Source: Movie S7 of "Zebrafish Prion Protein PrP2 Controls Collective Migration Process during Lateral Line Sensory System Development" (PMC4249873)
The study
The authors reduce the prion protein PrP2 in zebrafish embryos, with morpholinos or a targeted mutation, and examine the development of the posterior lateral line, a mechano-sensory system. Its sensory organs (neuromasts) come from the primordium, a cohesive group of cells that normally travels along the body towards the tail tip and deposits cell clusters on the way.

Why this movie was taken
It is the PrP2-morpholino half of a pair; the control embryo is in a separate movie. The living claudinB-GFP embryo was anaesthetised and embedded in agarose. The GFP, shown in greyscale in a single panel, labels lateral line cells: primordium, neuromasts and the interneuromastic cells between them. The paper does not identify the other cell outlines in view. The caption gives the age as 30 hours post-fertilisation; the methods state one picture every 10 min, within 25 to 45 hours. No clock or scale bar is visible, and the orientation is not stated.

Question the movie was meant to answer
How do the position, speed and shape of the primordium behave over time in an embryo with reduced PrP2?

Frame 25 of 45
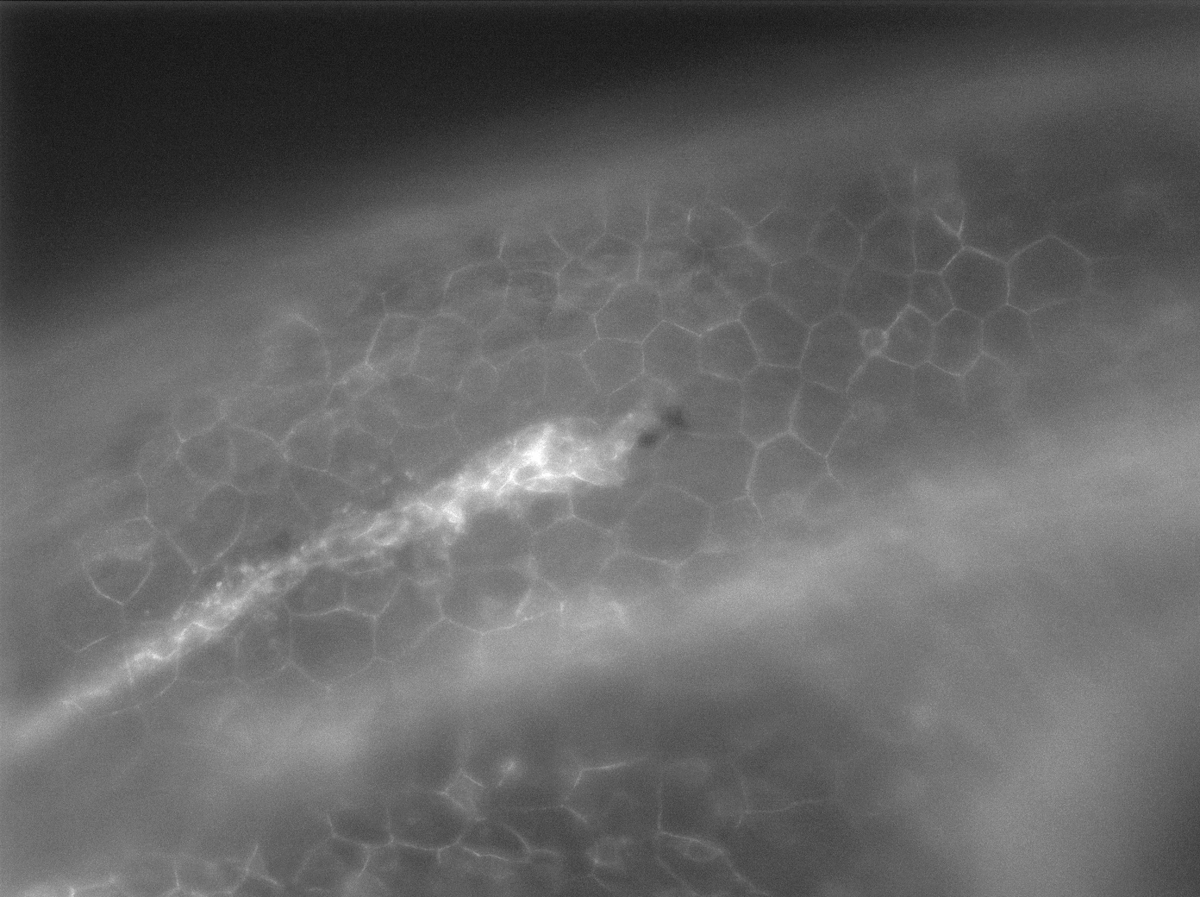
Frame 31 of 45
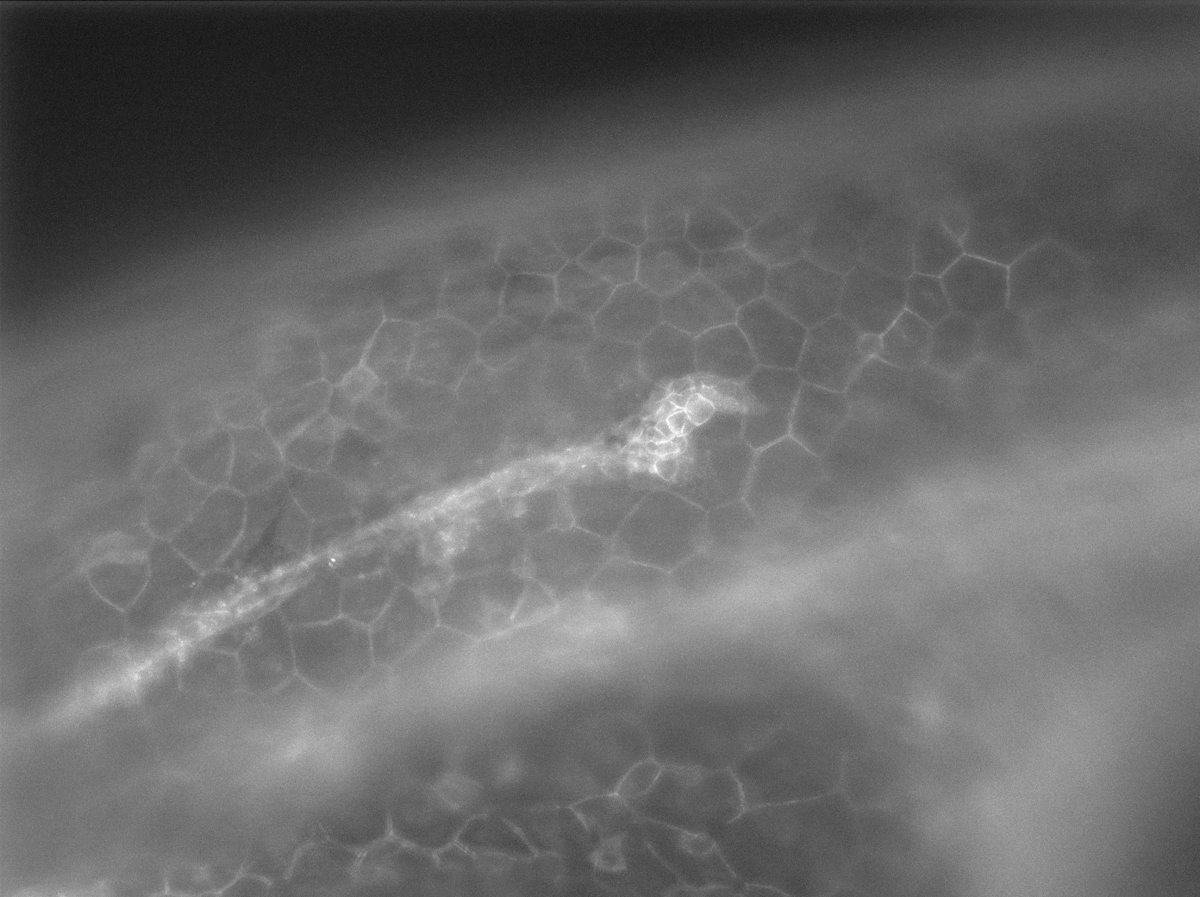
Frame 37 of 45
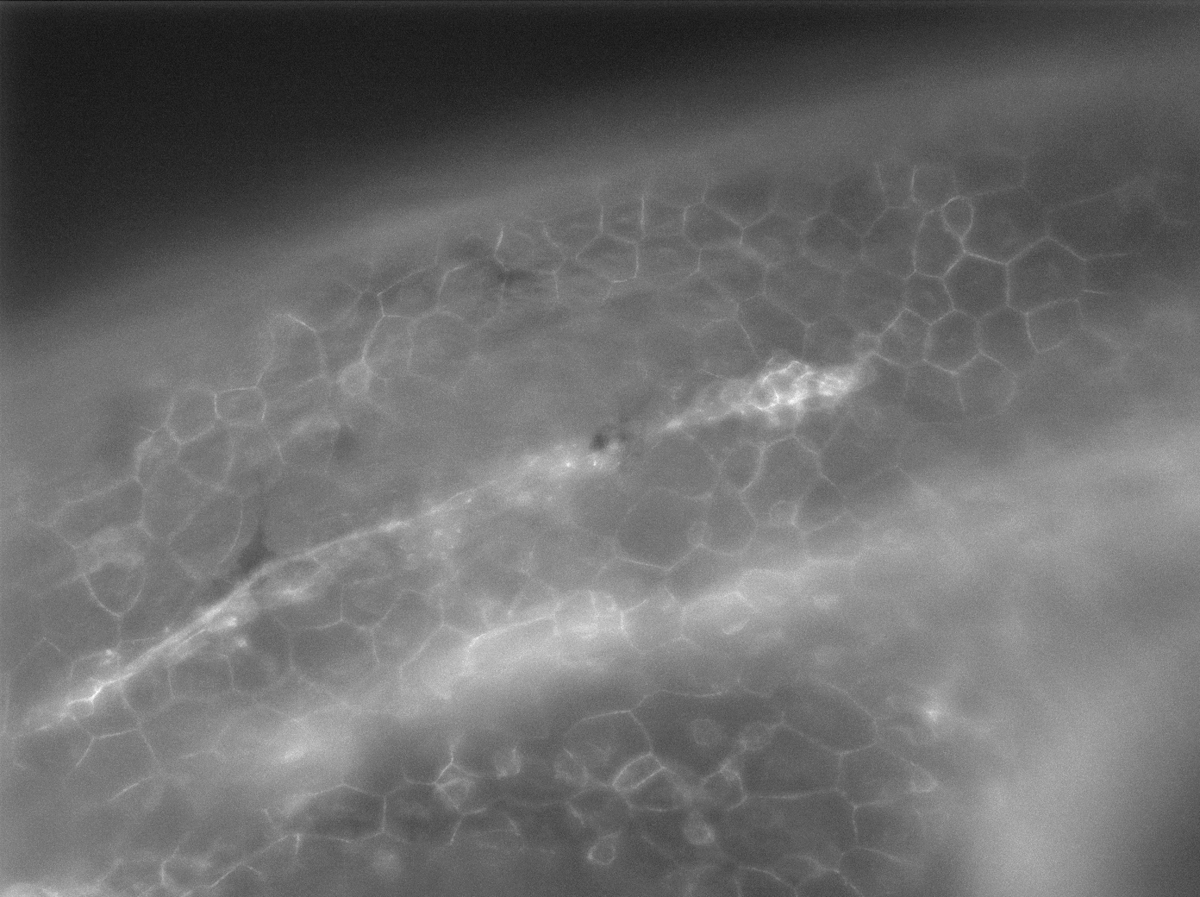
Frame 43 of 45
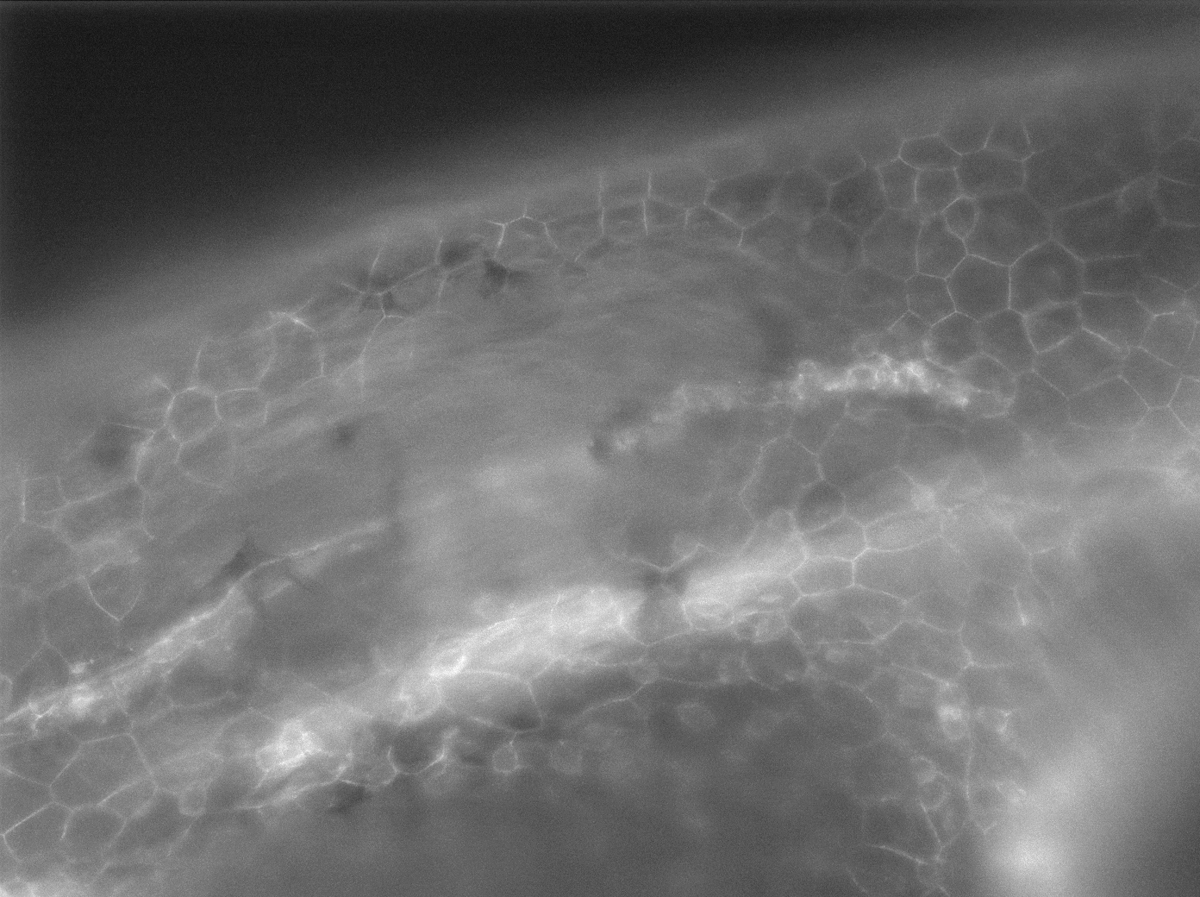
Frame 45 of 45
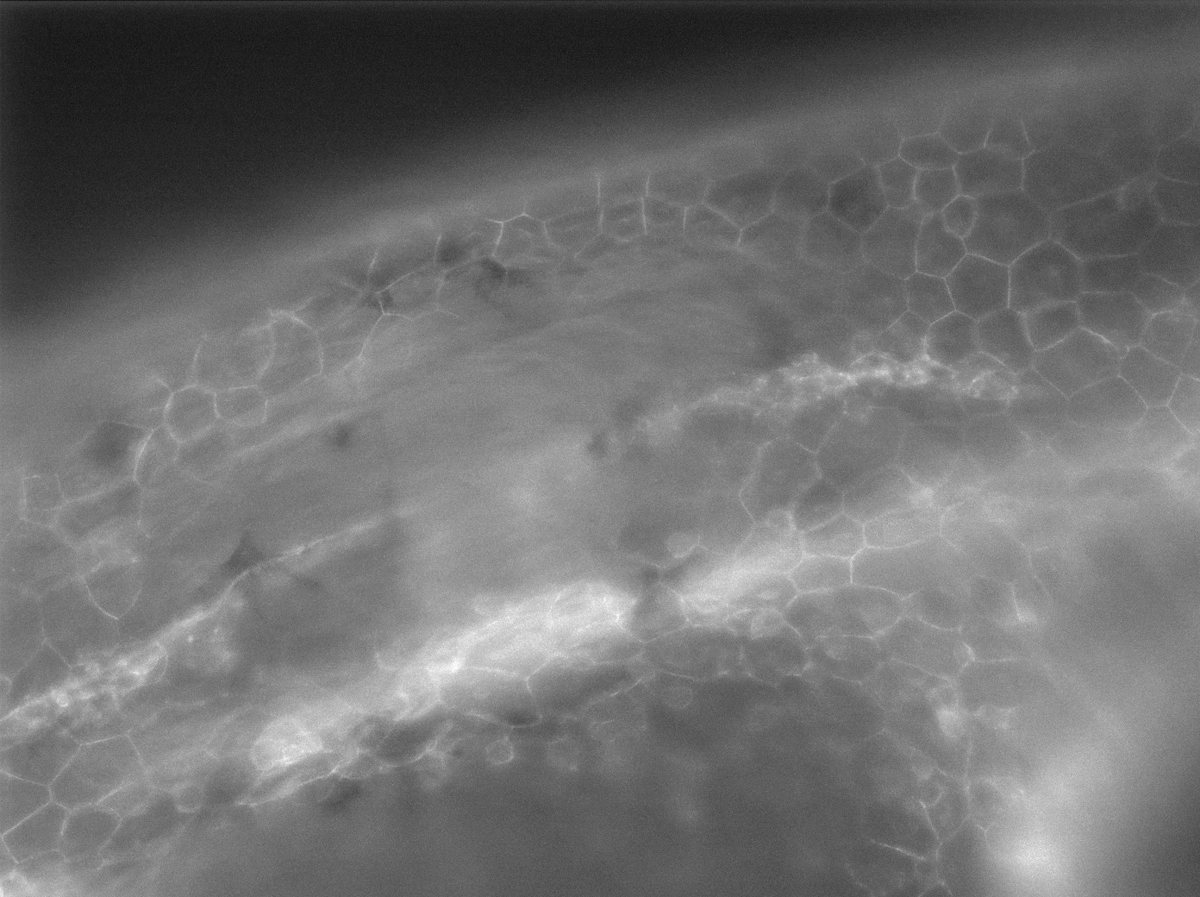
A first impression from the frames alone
A head that has lost much of its mass still migrates directionally. Seen: the compact front group shrinks strongly by frame 31, by more than half in area according to the notes, yet its tip keeps moving forward through frame 45. Established: trailing cells expressing Cxcr7b normally help make the local chemokine gradient. Inference: the small head must keep enough ligand-removing cells, re-specify them, stay coupled to the trail, or use another directional cue. The movie could therefore bear on how few cells suffice for self-guidance. Area is not cell number, and compaction or focus contributes.

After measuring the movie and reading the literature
Thinning cell group keeps moving, trail behind
In one fish embryo with reduced prion protein 2, the migrating sensory-organ group stalls, then moves on while stretching into a trail, so its front thins; the movie does not show how many cells it lost or what guides those that remain.

The tests that the self-guidance claim needs cannot be run here: 3D cell counts, receptor or ligand reporters, size-matched ablated controls, and a second morphant movie. What follows is one embryo against one control.

The lateral line primordium normally travels as a compact group whose trailing part removes chemokine. The first reader saw the front shrink by more than half by frame 31 while its tip advanced. The advance is real: the tip goes from x = 647 at frame 25 to 1001 at frame 45, with about 1 px net skin drift. The shrinkage is real but overstated. Within 150 px of the tip, area falls 36-48% from frame 11 to 31, and none of three thresholds reaches half; only a head of variable length does (-61%). Most of the loss is in frames 13-25, before the stated window. The control does not thin.

The front loses cells, or at least cell outlines. Counted in one plane in a fixed window, they average 22.6 in frames 9-13, 17.6 in 29-33 and 12.6 in 41-45. This went against my earlier hand-boxed count. Outlines also become smaller, and focus changes, so compaction and optics contribute. The material goes largely into the trail: trail area triples by frame 31 and summed signal is flat to frame 25. Against this, signal then falls 16% by frames 29-33 and about half by 43, so late loss, dimming and defocus cannot be separated.

Head and trail are linked in all of frames 1-33; the link is not measurable in 35-38, where a pigment spot and haze lie. A separated small front is therefore not excluded. Late travel is less straight. The largest head was the slowest, 6 against 15-23 px/frame, which reflects the early stall and is confounded with time.

Best explanation, about 70%: a weakly cohesive primordium, in line with the paper's rosette and E-cadherin defects, pays cells out while its front keeps ordinary guidance. Seen: thinning, trail growth, advance. Untested: cause, cell number, which cells remove ligand.

The paper partly reports it: the caption says the primordium finally migrates a little further, and Fig. 5 shows the smaller head with its trail, unmeasured. The nearest paper opened, on Lpar2b morphants, shows primordia of 57 instead of 82 cells and little cxcr7b moving at normal speed. Cut primordia resume if some Fgf-responding cells remain, and gradual depletion is known in lef1 mutants. What is left as new is a gradual version in one PrP2 morphant.

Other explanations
1. Mainly optical change and compaction, with head cell number near constant: about 12%. For: focus changes, area per outline -27% by frames 29-33, late dimming, pigment masking. Against: outlines also fall (-22%, then -44%), trail gains area, and thinning starts at frames 13-25 with no sharpness trend.
2. A small front that has separated and guides itself by an unusual route (re-specified ligand-removing cells or another cue): about 8%. For: no measured link in frames 35-38 while the tip advances. Against: the gap coincides with pigment and haze, linkage partly returns at 39-45, no receptor or ligand data.
3. Cell death or loss of deep cells: about 7%. For: signal loss after frame 27, granular spots along trail. Against: signal flat while most thinning occurs. Not directly tested.
4. Drift or growth carrying the tip: under 3%; skin moves about 1 px net in frames 25-45 against 354 px of tip advance.
Size does not set speed here in a simple way (largest head slowest), but size is confounded with time and the stall.

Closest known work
PMC5812253 (Lpar2b morphants; opened), nearest: primordium of 57 versus 82 cells with greatly reduced cxcr7b migrates at normal speed; the authors suggest even a small amount of Cxcr7b may do. Same: a small primordium keeps migrating. Differs: small from the start, cells counted, no progressive thinning. Its caFGFR1 case stops early leaving a narrow trail.
PMC5393887 (opened): model, with the laser cuts of Dalle Nogare 2014 (not opened). Rear removed but some Fgf-responding cells kept: stalls briefly, then resumes; in the model, none kept: no net forward movement. Differs: acute cut.
PMC6107837 (review, opened): lef1 loss gradually depletes leading cells until the primordium disperses; loss of Cxcr4b or Cxcr7b stops migration.
PMC7688310, PMC12190344, PMC12190404 (opened): no matching case in passages read.
Left as new: only the gradual thinning, measured together with continued advance, in one PrP2 morphant.

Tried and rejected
Drift as cause of late advance: rejected. Skin cells coming into focus as cause of the trail gain to frame 31: rejected, off-track area at most 773 px. Threshold: does not change the direction, but it and the head definition set the size, 36-61%. Hand-boxed outline count: replaced by a fixed-window count of every frame, which went against my earlier reading of no cell loss. Visual claim of a join to frame 37: withdrawn, measured only to frame 33. Absolute comparison with control speed: not made, no scale bar, and equal magnification and interval are unproven. Repeated frames: none, minimum frame difference 4.1. First drift script failed, rerun as a check.

